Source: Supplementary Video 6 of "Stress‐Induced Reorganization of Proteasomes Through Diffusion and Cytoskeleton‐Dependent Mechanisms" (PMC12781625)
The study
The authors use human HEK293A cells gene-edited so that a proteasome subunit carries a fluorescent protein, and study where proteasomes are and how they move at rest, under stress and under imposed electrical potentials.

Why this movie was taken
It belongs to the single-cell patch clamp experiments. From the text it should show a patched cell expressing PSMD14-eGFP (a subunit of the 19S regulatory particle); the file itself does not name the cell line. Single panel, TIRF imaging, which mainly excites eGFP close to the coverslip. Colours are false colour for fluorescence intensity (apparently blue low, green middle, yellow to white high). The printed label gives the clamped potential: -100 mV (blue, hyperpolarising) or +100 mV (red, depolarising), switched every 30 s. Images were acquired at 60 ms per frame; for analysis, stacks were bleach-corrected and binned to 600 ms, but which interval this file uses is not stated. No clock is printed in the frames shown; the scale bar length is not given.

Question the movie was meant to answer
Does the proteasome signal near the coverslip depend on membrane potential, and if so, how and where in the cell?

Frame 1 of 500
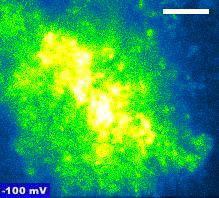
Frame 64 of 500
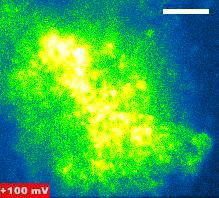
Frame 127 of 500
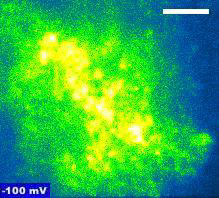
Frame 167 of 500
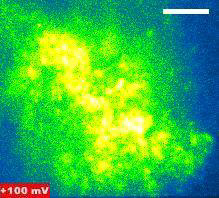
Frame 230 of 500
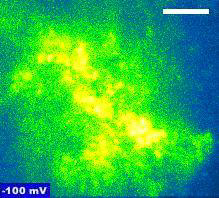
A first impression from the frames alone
The basal proteasome signal rises at -100 mV and thins under +100 mV, and its turning points come after the voltage switch. Frames: the band is full late in -100 mV and early in +100 mV (157, 257, 371, 471) and thin or broken late in +100 mV and early in -100 mV (100, 214, 314, 414). My notes measured a loss of about 12-14% per complete cycle, with most rises running past the switch. Knowledge: a single first-order relaxation driven by a square step reverses at the step and cannot keep rising afterwards. Inference: the voltage, if causal, must act through at least two slow stages or a true delay, such as ion accumulation, then water or cortical change, then membrane height or tether release. Direct electrical pulling would not behave this way.

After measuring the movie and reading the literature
Late reversals may be a mistimed voltage label
The proteasome signal at the cell base does rise and fall with the imposed voltage, but its lateness behind the printed label grows from about zero over five minutes, which a mistimed label explains at least as simply as a slow multi-step mechanism; the movie cannot settle which.

The first reader saw the proteasome layer at the base of this clamped cell fill at -100 mV, thin at +100 mV and turn late, and argued that voltage must act through at least two slow steps. The test that would settle this, the recorded voltage beside camera time stamps, is not available, so what follows is about which readings survive.

The oscillation is real. The label changes every 50 frames, and displayed luminance changes by about 6-8% per step through nearly five cycles, in all six cell regions measured. It is the paper's own result for this experiment.

The lateness is not constant. Turning points lag the label by -3, 2, 6, 5, 10, 7, 15, 14 and 21 frames, one turn every 52.5 frames (52.0-53.0). A chain of constant slow steps should settle to a constant lag. One slow stage reversing at switches spaced 52 frames apart fits far better than constant two-stage or delay models tied to the label, and needs no offset. In Fig 3B, read by eye, the same trace turns every 34 s while the drawn bar steps every 31 s, moving from about 6 s early to 16 s late. A voltage response cannot precede its switch, so bar and trace are not aligned there.

Much speaks against certainty. When I let a second stage slow down during the recording, with the label correct, it fitted this movie slightly better than the clock error, with one extra parameter. It did worse in one Video 8 cell and better in another. Of three proteasome cells that can be timed, two show the growing lag and one does not; that one favours a real lag. The cells disagree on step length (52, 54-55, 49), and camera readout overhead would err in the opposite direction, so the voltage steps themselves would have to be longer than stated. The passages read say nothing on synchronisation.

Linear timing error between devices is well known, though far smaller than here.

Side note: the control USP21, one cell, carries a weak component of similar period and phase (1.4% against 6.4%). With the sharpness and shift correlations this is compatible with a small height or focus part, untested.

Conclusion: oscillation confirmed and published; growing lag seen; mistimed label inferred, about 60%. The claim that voltage must act through two slow stages is not supported, though a slowing second stage is not excluded.

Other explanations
(a) A second biological stage that slows as the cell is dialysed, label correct: about 25%. For: fits 3 of the 4 traces (main, Video 8 bottom left, USP21) a little better than the clock model with one extra parameter. Against: much worse in Video 8 bottom right (-54 vs -73); needs near-zero lag at the start; Fig 3B shows an early lead.
(b) A constant two-stage or delayed response, the reader's reading: about 12% here. For: fits Video 8 bottom left (-57), where it beats the clock model. Against: rejected in this movie (-78/-81 vs -121) and Video 8 bottom right; best delay changes from 6 to 14 frames between halves here.
(c) Free-running, stage or focus rhythm: about 3%. For: 0.23 px periodic image shift at 110 frames; sharpness correlates -0.65 with brightness; right background oscillates 2.9%. Against: near the stimulus period; 0 of 2 unpatched neighbours in Video 5 show it (but that is another movie; no constant-voltage recording exists to test it).
(d) Bleach correction: adds slow trend (background rises), not this rhythm.
Transport versus membrane height is untested. USP21, reported as unresponsive, has a weak component of similar period and phase (1.4% vs 6.4%), compatible with a small generic height or focus part; it is 1 cell.

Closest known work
PMC12781625 (opened, source): same cell and oscillation; lag readable in Fig 3B, not analysed. PMC10199308 (opened): synchronising electrophysiology with video; device clock differences give a linearly growing time error that must be normalised. Same linear signature, but its simulated error is 0.01% against about 5% here, so ordinary oscillator drift is not the cause; a wrong nominal step or interval would be needed. PMC8896687 (search abstract only): clock drift between stimulus and recording computers. Left as new: only the measured growing lag in these movies. No paper on proteasome lag after voltage steps surfaced in the searches.

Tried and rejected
Colour-scale artefact: arc length along the colour map, luminance and red channel agree. Duplicate or spliced frames: none. Regional delay: all regions share about 52 frames. Lateral drift: up to 1.45 px on one axis, 0.23 px of it periodic. Apparent footprint area oscillates at 106-108 frames but is thresholded on intensity, so not independent. Second stage plus free clock: no gain in this movie. Not rejected: slowing second stage. Caveats: the slow time constant sat at the edge of its grid (120-160 frames); Fig 3B was read by eye; Video 8 bottom left knots were unreliable.

